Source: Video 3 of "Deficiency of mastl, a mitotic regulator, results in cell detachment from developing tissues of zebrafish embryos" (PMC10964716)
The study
The authors use zebrafish embryos with a mutation (kt441b) in mastl, a kinase that acts in mitosis, to study how cells of the chordo-neural hinge (CNH, the primordium of axial tissues in the tailbud) behave as the tail forms.

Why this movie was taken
To follow individual CNH cells live. The embryo is probably a mastl kt441b homozygote (a sibling control is not excluded). Green is Kaede driven by foxa2 regulatory sequences, marking the CNH and axial tissue; magenta is Histone H2A-mCherry, marking nuclei and chromosomes in a subset of cells. Leica SP8 confocal, 40x water lens, z-stacks every 3–4 min for 3–4 h, at about the 8- to 16-somite stage. Three panels appear to be orthogonal views, with crosshairs apparently marking the followed position; the view or embryo may change between clips. The inset drawing boxes the imaged region. No clock or scale bar is visible in the frames seen.

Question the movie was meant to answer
How do the followed nucleus and its chromosomes change over time, and where is the cell relative to the green tissue?

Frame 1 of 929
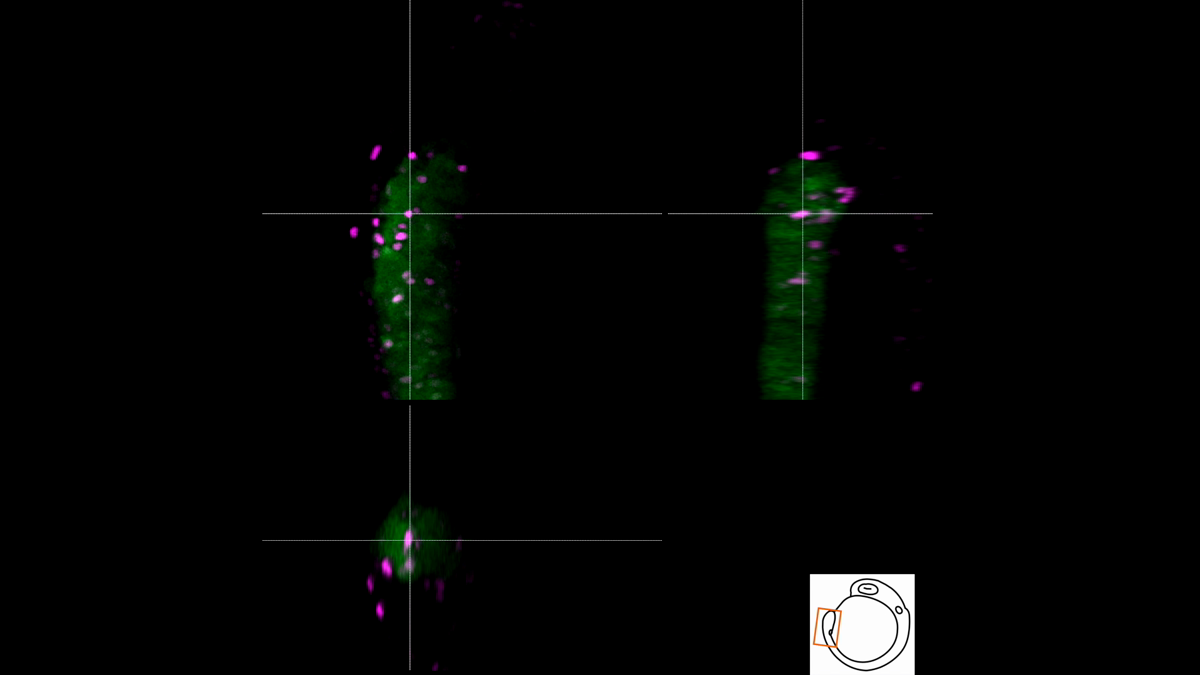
The tailbud is extending the embryo's axis, and its chordo-neural hinge (CNH) supplies cells to the midline tissues: notochord, floor plate and hypochord. Here foxa2-driven Kaede marks this lineage as a continuous rod with a blunt end, probably the posterior CNH, leading into older axial tissue. Faint transverse banding farther from the tip may reflect notochord cells beginning to stack.

Axial progenitors must divide accurately while they are sorted into these tissues. From other work, Mastl acts through Ensa/Arpp19 to restrain the phosphatase PP2A-B55, so that Cdk1 substrates stay phosphorylated until mitosis is complete; without it, cells can enter mitosis poorly, exit early or missegregate chromosomes. If this embryo is a mastl mutant, the movie tests what such a fault does to single CNH cells.

H2A-mCherry labels scattered nuclei, so individual cells can be followed. The chosen nucleus lies inside the Kaede domain in all three views, a short way anterior to the tip, while other labelled nuclei flank the rod, probably in neighbouring tissues. Its chromatin is one compact, bright body, and its elongation in depth is probably axial blur. No metaphase plate or separating chromosomes are resolved, so a small interphase nucleus, condensed mitotic chromatin and a dying, pyknotic nucleus all remain possible.

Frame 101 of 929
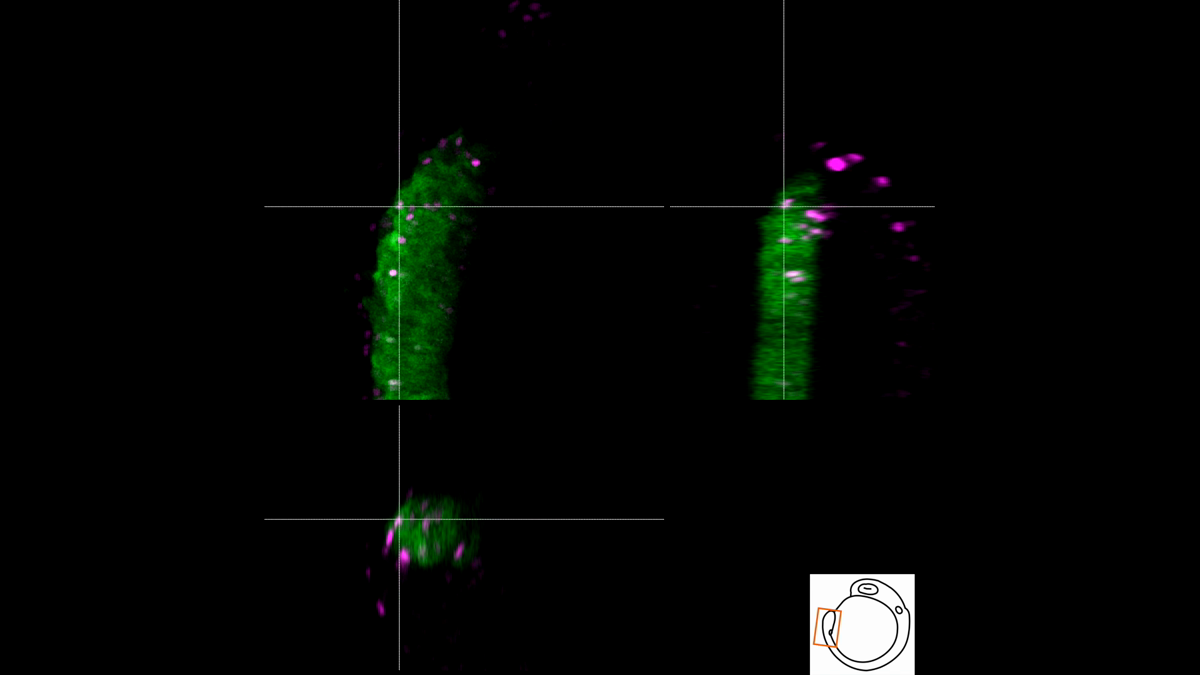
The followed axial progenitor appears to divide, and one product moves to the flank of the primordium. Its chromatin stays compact until about frame 31 and stretches obliquely by 41; by 51 two small bright pieces lie apart from a larger, mottled mass just posterior and medial to them. A companion recording of the same embryo shares this opening and then follows the mottled mass, so the authors probably treat the two as daughters. No metaphase plate is resolved, and the unequal look could mean late mitosis, uneven segregation or a neighbour entering the plane. From other work, cells lacking Mastl can missegregate chromosomes and fail to complete cytokinesis (PMC5025047).

This movie keeps to the anterior-lateral product. Its chromatin is lobed at 71–81 and then draws into a short bar, consistent with a daughter nucleus re-forming, though a faulty mitosis could look similar.

The cell moves gradually from deep within the Kaede rod to its lateral edge, also in cross-section. The same neighbours surround it before and after Kaede brightens abruptly, so it is very likely the same cell throughout. That brightening does not coincide with one in the companion recording, so it is a display change rather than foxa2-driven synthesis. The rod's posterior end leans to one side while the older rod stays straight; cells there probably rearrange as the tail grows, although tilting could add to the lean.

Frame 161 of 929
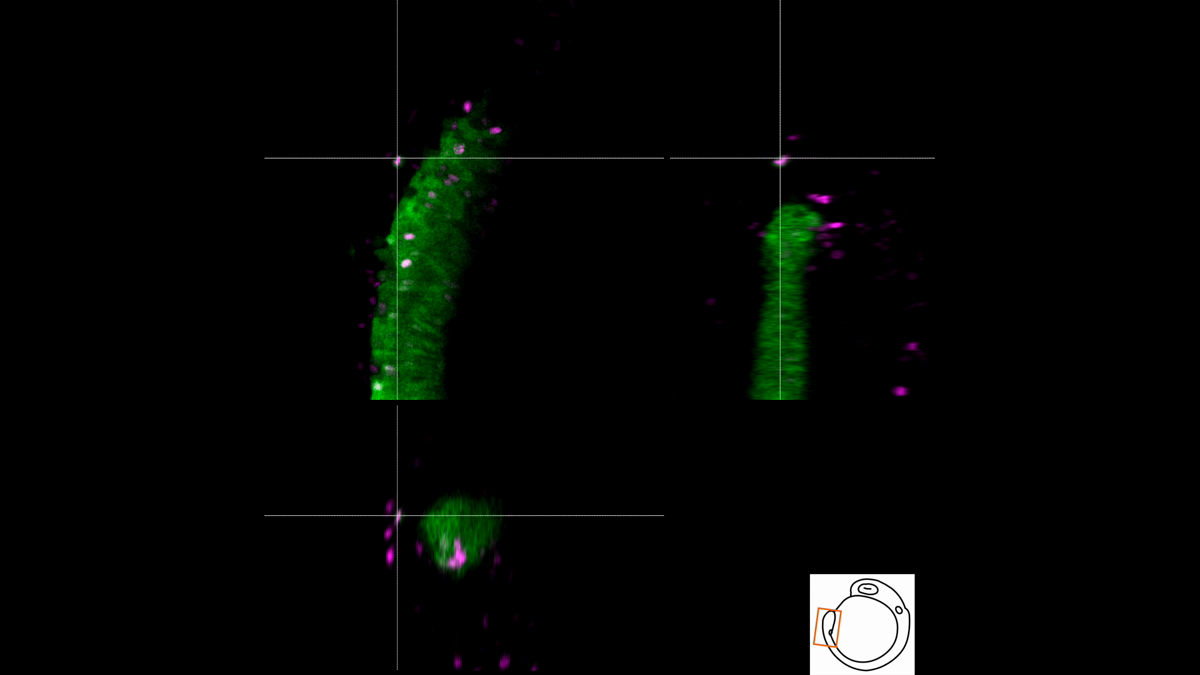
The followed cell is leaving the axial primordium. Its nucleus starts on the lateral edge of the Kaede rod, then a gap opens steadily, until it lies clear of the rod in cross-section. Kaede still overlaps its chromatin, which supports an origin in the foxa2 lineage rather than in a neighbouring tissue. This separation continues the outward displacement that began after the chromatin divided into two groups.

The cell also advances posteriorly roughly with the tip, while labelled cells farther forward in the rod barely advance, so the posterior axis is lengthening. Its lateral position hardly changes as the rod leans away, so it may be losing adhesion and being left aside by converging neighbours rather than crawling outward. A change of fate or extrusion is also possible.

Its chromatin stays small and compact, with no further division or fragmentation resolved. Transverse bands in the older rod are clearer, consistent with notochord stacking. The rod's narrowing in the side view partly reflects the slice following the cell off-axis.

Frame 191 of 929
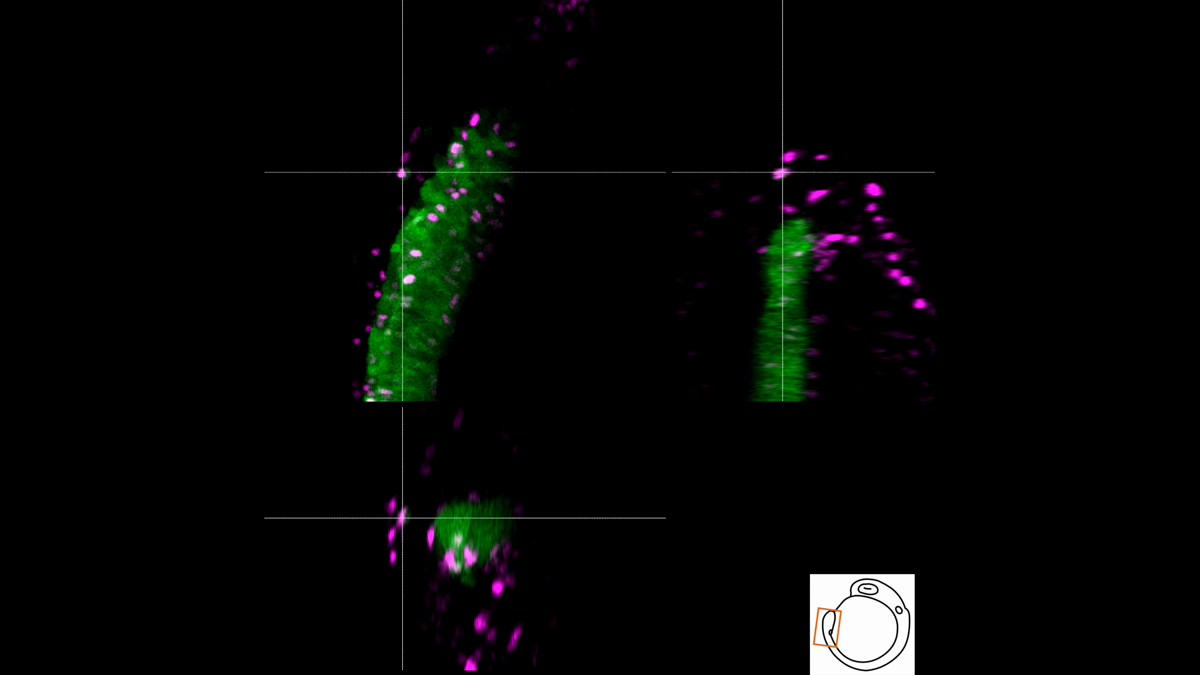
The followed cell stays outside the axial primordium, and its separation is completing slowly rather than reversing. In cross-section the Kaede-free gap widens modestly as the posterior rod leans farther away. The cell keeps pace with labelled nuclei inside the rod, so no further advance relative to them is evident, and the final shift of everything together is probably stage drift or reframing.

The cell now lies beside a row of nuclei without detectable Kaede, while its own chromatin still overlaps Kaede. This persistent mismatch supports a cell of foxa2 lineage stranded in a neighbouring tissue. The curved line of nuclei newly visible in the side view probably marks the tailbud surface, and the cell lies close to it, so movement toward an outer layer is possible but not shown.

H2A-mCherry rises abruptly across all tissues at the end, too broadly for division or new expression; a gain or display change is likelier. The followed chromatin remains one compact body, with no resolved division or fragmentation.

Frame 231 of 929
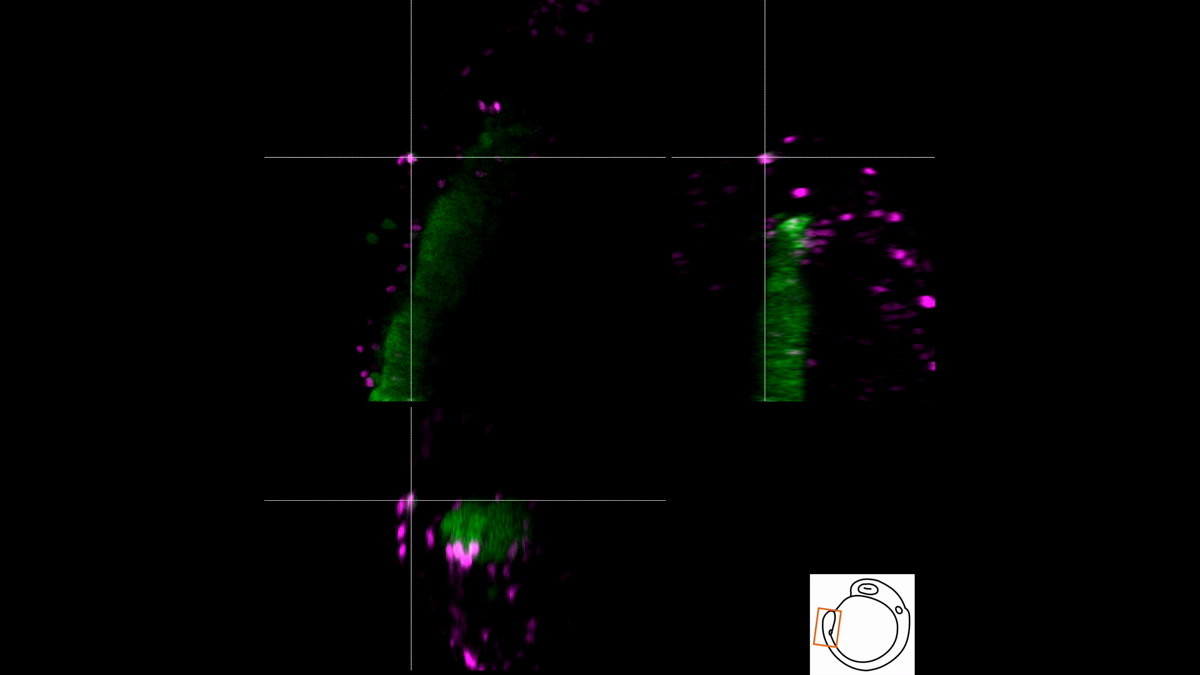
The followed cell has stopped moving away from the axial primordium sideways and is now moving along its flank. In cross-section the Kaede-free gap holds roughly steady, but the cell climbs in depth from beside the rod's body to level with its upper face. It also passes neighbouring nuclei in the row beside it, so tissue drift alone is unlikely. Migration between tissue layers or passive shearing could both produce this. Being merely left behind by the leaning rod now looks incomplete as an explanation.

The rod has not lost foxa2-driven Kaede: the optical plane follows the cell to the rod's surface, and cross-section signal persists.

Rounded Kaede-positive bodies without visible H2A-mCherry lie outside the rod, farther anterior. They may be other displaced cells lacking the mosaic nuclear label, foxa2-expressing endoderm, or dying cells.

The followed chromatin stays compact and Kaede-associated. The body touching it is probably a neighbouring nucleus, since no plate or separation is resolved.

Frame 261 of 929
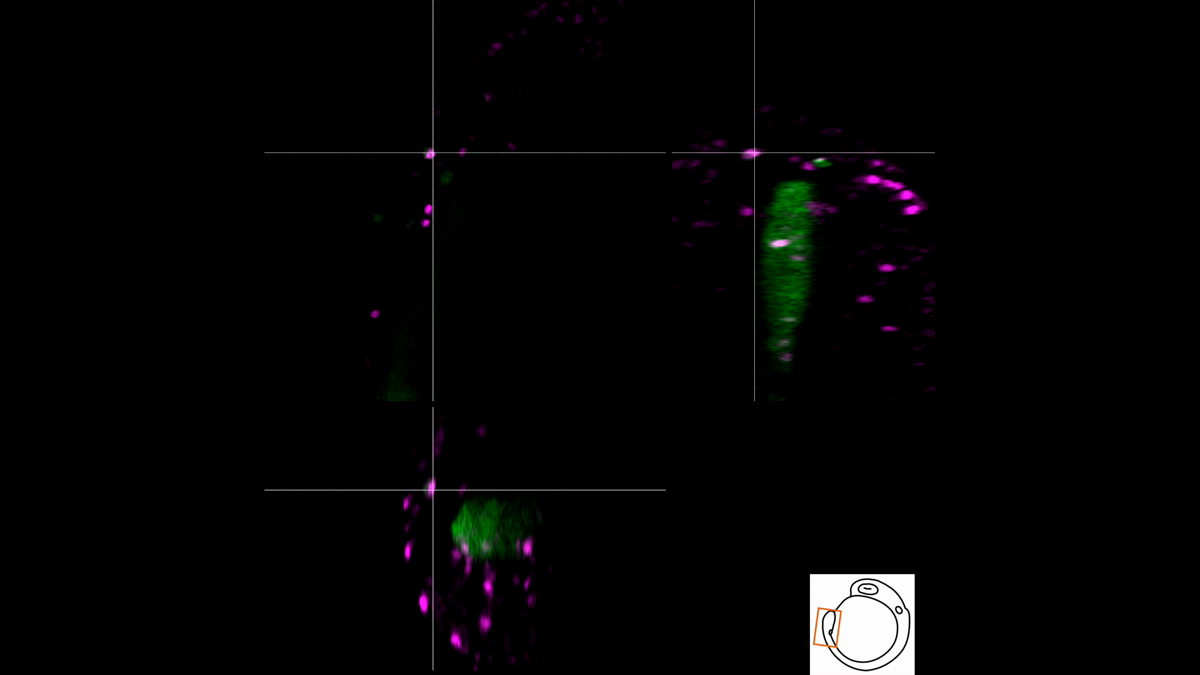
The followed cell keeps climbing and now lies above the upper face of the axial primordium. In cross-section it moves from level with that face to clear of it, then shifts back toward the midline late in the interval, leaving the row of flanking nuclei as its sideways gap to the rod narrows. Because it changes position against both tissues, drift alone is unlikely. It is probably moving between tissue layers, though shear or squeezing by neighbours could also carry it. Its chromatin still overlaps Kaede, so this is not evidence that it is rejoining the rod.

The body that touched it is no longer beside it, while the followed chromatin stays one compact spot, supporting a passing neighbour over a division.

The rod's apparent shortening in the side view reflects a slice crossing the leaning tissue obliquely, not loss of axis. That slice also exposes a small Kaede-positive body, probably beside the rod rather than beyond its tip, with probable H2A overlap. It may be a second displaced cell, but its origin was not seen.

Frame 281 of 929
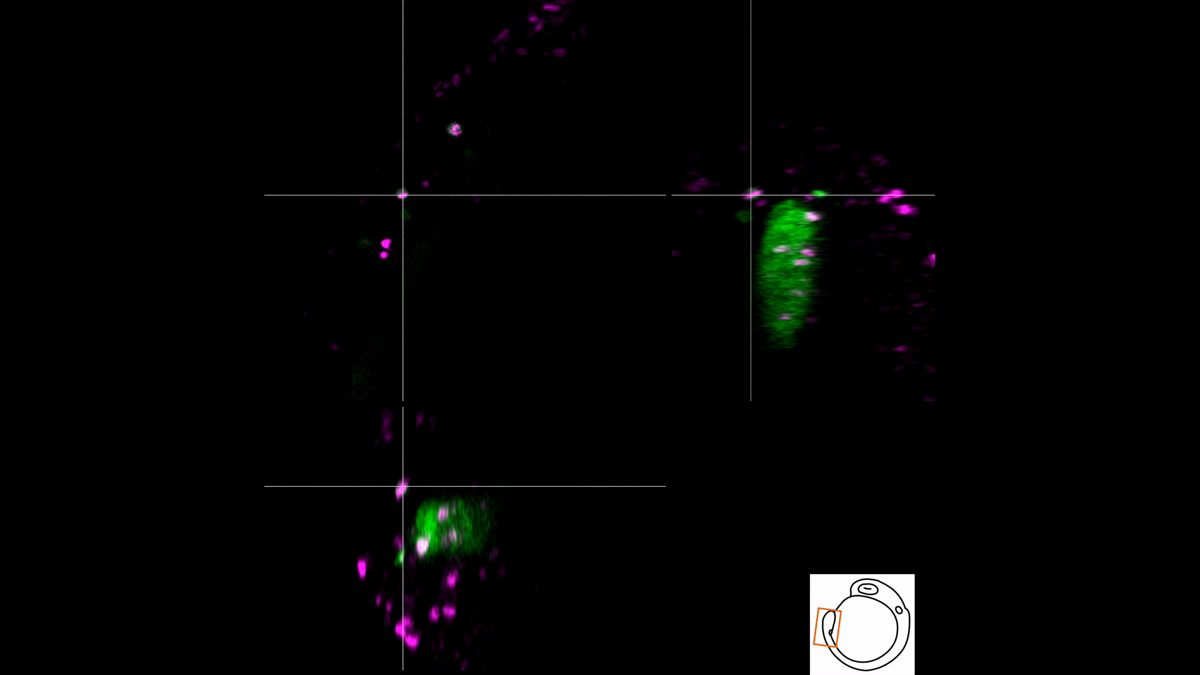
The followed cell has stopped climbing and is edging back over the flank of the axial primordium, without rejoining it. In cross-section its sideways gap to the Kaede rod narrows in the first half, then holds, while it stays just above the rod's upper face. It also shifts toward the midline relative to the two bright flanking nuclei and a faint Kaede-positive body, so this is not only the later shift shared by the whole field. Crowding by neighbours or active migration could both move it. Its chromatin remains one compact, Kaede-associated body.

The cell is not alone outside the rod. The small Kaede-positive body lies on the same flank but deeper. Farther posteriorly, another rounded body enters the optical plane, with mottled H2A inside a Kaede rim. Its position coincides with the cell followed in the companion recording of this embryo, which starts from the same nucleus. It is therefore probably the other daughter, and in that recording it left the rod's upper edge a few time points earlier. Both products of one progenitor would then be displaced together, which is harder to explain by a purely local accident. Its mottled chromatin stays one body, so it need not be dividing again.

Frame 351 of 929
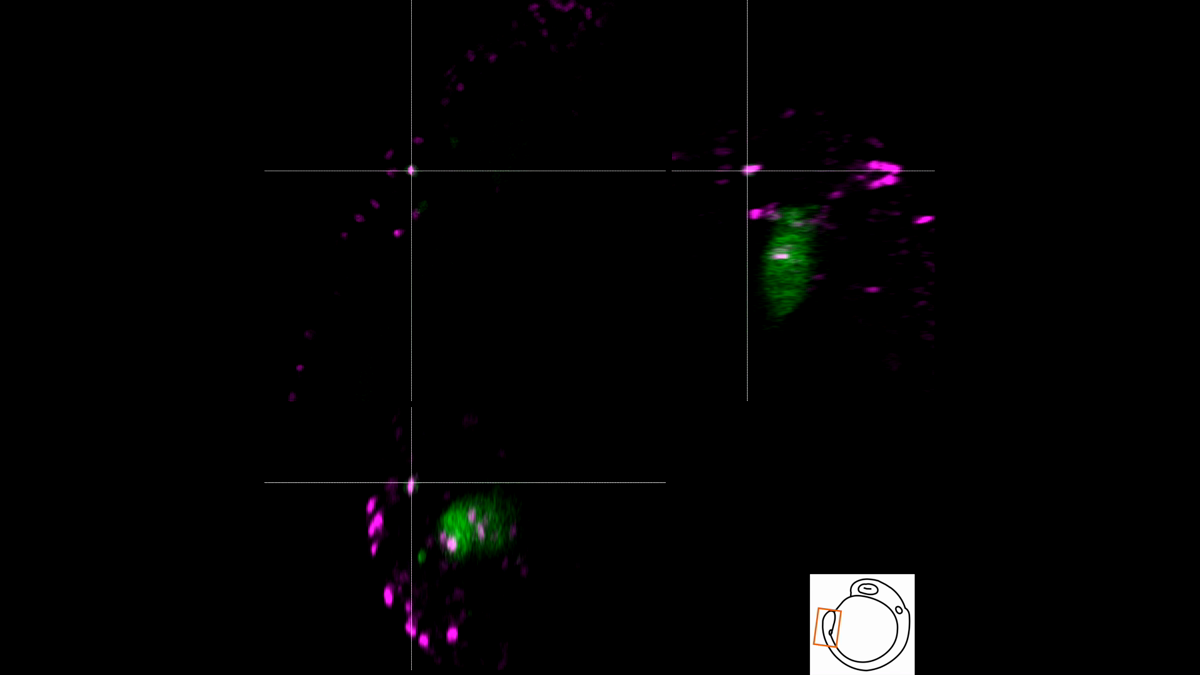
The followed cell's return toward the axial primordium was brief, and it is being separated from the rod again. In cross-section its sideways gap to the Kaede tissue stays small at first, then widens steadily before levelling off, while its height above the rod changes little. It also moves posteriorly, slightly ahead of a bright nucleus inside the rod but roughly in step with labelled cells outside it. Posterior flow of the flanking tissue past a leaning rod could therefore carry it passively; independent migration is not required.

Labelled nuclei now form a row lateral to the cell, probably near the tailbud surface. The cell still lies inside that row, so extrusion has not occurred. Its chromatin remains one compact, Kaede-associated body, with no plate or daughters resolved.

The small Kaede-positive body persists in cross-section, now nearer the rod than the followed cell. The mottled body fades only because it climbs out of the optical plane: the companion recording, which appears to follow it as the other daughter, shows it still present as a single nucleus with a Kaede rim, higher above the rod.

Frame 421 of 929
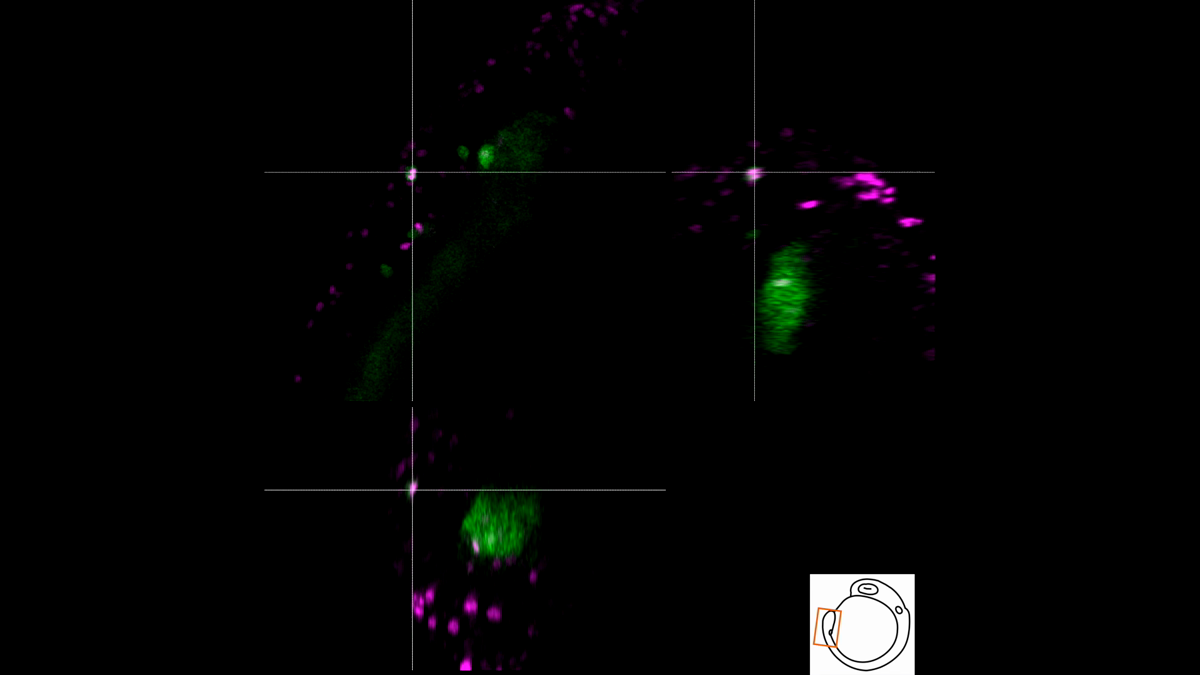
The followed cell keeps running posteriorly past the axial primordium and again ends up more isolated from it. Its distance from a labelled nucleus inside the rod grows steadily, while the sideways gap in cross-section holds at first and widens only late. Because the rod leans away, a cross-section that travels posteriorly with the cell cuts it farther off, so some of this widening needs no new lateral movement. The cell also settles to about the level of the rod's upper face, which brings faint Kaede tissue into its plane. Posterior tissue flow or active migration remains possible.

A Kaede rim now surrounds its compact H2A signal, strengthening the case for an intact foxa2-lineage cell, though dying cells can also keep Kaede. No division or fragmentation is resolved.

Several rounded Kaede-positive bodies now lie outside the rod. One persists between the followed cell and the tip; a brighter one abuts the tip late, probably entering the plane. They suggest wider shedding of axial cells, but their exits were not seen.

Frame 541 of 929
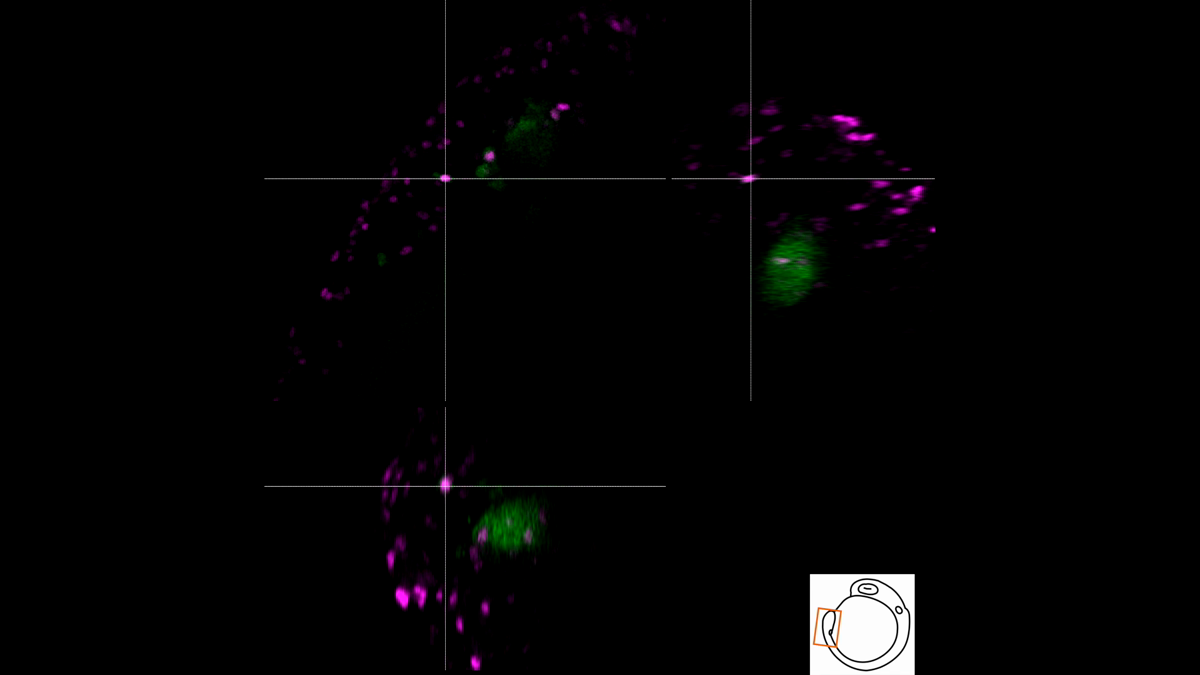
The followed cell's isolation is partly reversing: it shifts medially and the axial primordium comes nearer, but they do not touch. In cross-section its sideways gap to the Kaede rod narrows, mostly in the first half, while it climbs again above the rod's upper face and then levels off. Surface nuclei now form a curved row well lateral to it, and its posterior lead over the rod tip shrinks. Movement has therefore been neither a steady exit nor progressive extrusion; active wandering or tissue bending could produce these reversals.

Kaede around its chromatin weakens until H2A dominates. The largest drop, at 461, is shared by the whole rod in one time point and points to display or acquisition; a slower fall follows while the rod holds nearly steady. Bleaching, protein loss or a shifted plane could explain that remainder, so it does not establish foxa2 shutdown or a fate change. The chromatin stays compact, with no resolved division or fragmentation.

Near the tip, a Kaede-associated body now contains clear H2A, so it is a nucleated foxa2-lineage cell rather than anucleate debris. Its place matches the other daughter in the companion recording, which has come back down into this plane beside the rod's upper face. Other Kaede-positive bodies cluster next to it, their exits unseen.

